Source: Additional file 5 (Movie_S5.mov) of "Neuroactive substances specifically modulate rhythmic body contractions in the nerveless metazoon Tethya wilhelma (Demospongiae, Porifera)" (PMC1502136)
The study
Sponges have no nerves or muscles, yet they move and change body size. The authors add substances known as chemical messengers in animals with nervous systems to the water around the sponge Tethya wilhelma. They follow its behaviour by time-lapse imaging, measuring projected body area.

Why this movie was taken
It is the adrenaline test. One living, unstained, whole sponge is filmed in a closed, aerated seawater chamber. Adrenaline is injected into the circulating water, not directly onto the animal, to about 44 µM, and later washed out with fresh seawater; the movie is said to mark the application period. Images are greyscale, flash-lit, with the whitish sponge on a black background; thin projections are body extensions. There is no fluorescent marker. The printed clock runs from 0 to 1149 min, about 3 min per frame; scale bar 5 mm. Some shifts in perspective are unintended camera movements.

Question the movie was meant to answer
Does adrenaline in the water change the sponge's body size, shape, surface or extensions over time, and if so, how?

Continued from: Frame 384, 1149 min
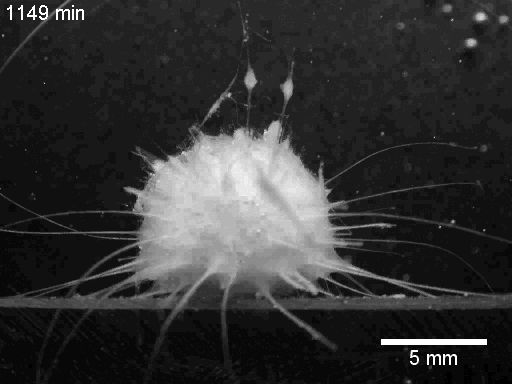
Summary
*Tethya wilhelma* behaves as a water-filled contractile body. Pinacocytes probably shorten together, narrowing the canals and expelling water. Relaxation and choanocyte pumping then probably refill it.

Before adrenaline, the sponge contracted from about 9, 99, 190 and 286 min (every 90–96 min), each time losing about 40% of its projected area in 12–16 min. It regained most of that within about 20–30 min, then filled slowly.

Adrenaline was marked from 345 to 798 min. The sponge stayed expanded past its expected contraction near 375–380, then contracted from about 528 and 688 min, after intervals of about 240 and 160 min, and lost only about 30% each time. A contraction of nearly full depth began near 798, about 110 min later, just as the water was exchanged. Later onsets, near 903, 1000 and 1098, were about 105, 97 and 98 min apart, with losses again slightly over 40%. The extensions kept remodelling throughout.

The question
The movie answers this partly. Adrenaline caused no immediate contraction, swelling or clear surface change. Two things changed and recovered. Timing: an interval of about 240 min against 90–96 before, progressive shortening, and near-baseline intervals after washout. Depth: about 30% loss in the first two contractions in adrenaline against about 40% before and after, although the body was also slightly smaller when those contractions began. Shrinkage and refilling kept their usual speed, so the contractile cells still worked; a slowed trigger with fewer or less strongly contracting cells fits best. After washout the expanded body was nearly a tenth larger than before, partly uncertain because the camera and animal shifted. Extensions lengthened and retracted before, during and after exposure, with no clear drug effect. In two companion movies of other animals, contractions began within minutes of adding glycine or a nitric oxide donor, so an addition alone need not hold a sponge expanded. This one animal, without a plain seawater injection, still cannot exclude disturbance or drift.

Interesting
1. The rhythm recovered while adrenaline was still marked (intervals 240, 160, 110 min). The cells may adapt, or adrenaline may oxidise or be taken up. The water and sponge dim gradually after the addition and brighten within minutes of the exchange, which would fit coloured oxidation products (adrenaline forms a red one, PMC12457966), although settling particles could darken the water too. I am fairly sure of the trend, not the cause, and the contraction at 798 may have been provoked by the exchange. Measuring adrenaline in the chamber, re-dosing and a seawater-injection control would separate these.

2. The stalked swellings, probably buds, moved steadily away from the crown, from about 0.6 mm at 0 min to 1.1 mm at 342, 1.7 mm at 690 and 2.6 mm at 1149. The rise began before adrenaline and shows no clear change in it. The stalks may be elongating before release; buds in this species typically detach about 48 h after appearing (PMC2749020). I am moderately sure, since tilting changes the apparent length. Two-camera filming through detachment, with tracking of stalk cells and spicules, would test it.

3. The swellings came together in every contraction, closest at or a few minutes after the smallest body size, from about 1.6–2 mm to 0.8–1 mm apart, but only to 1.1–1.3 mm in the two shallow contractions in adrenaline. The crown may contract or relax out of step with the flanks, perhaps as a spreading wave; contraction waves are reported for this species (PMC4237394). I am only moderately sure, because tilting could contribute. Tracking surface particles in three dimensions at intervals of seconds would show any local order.

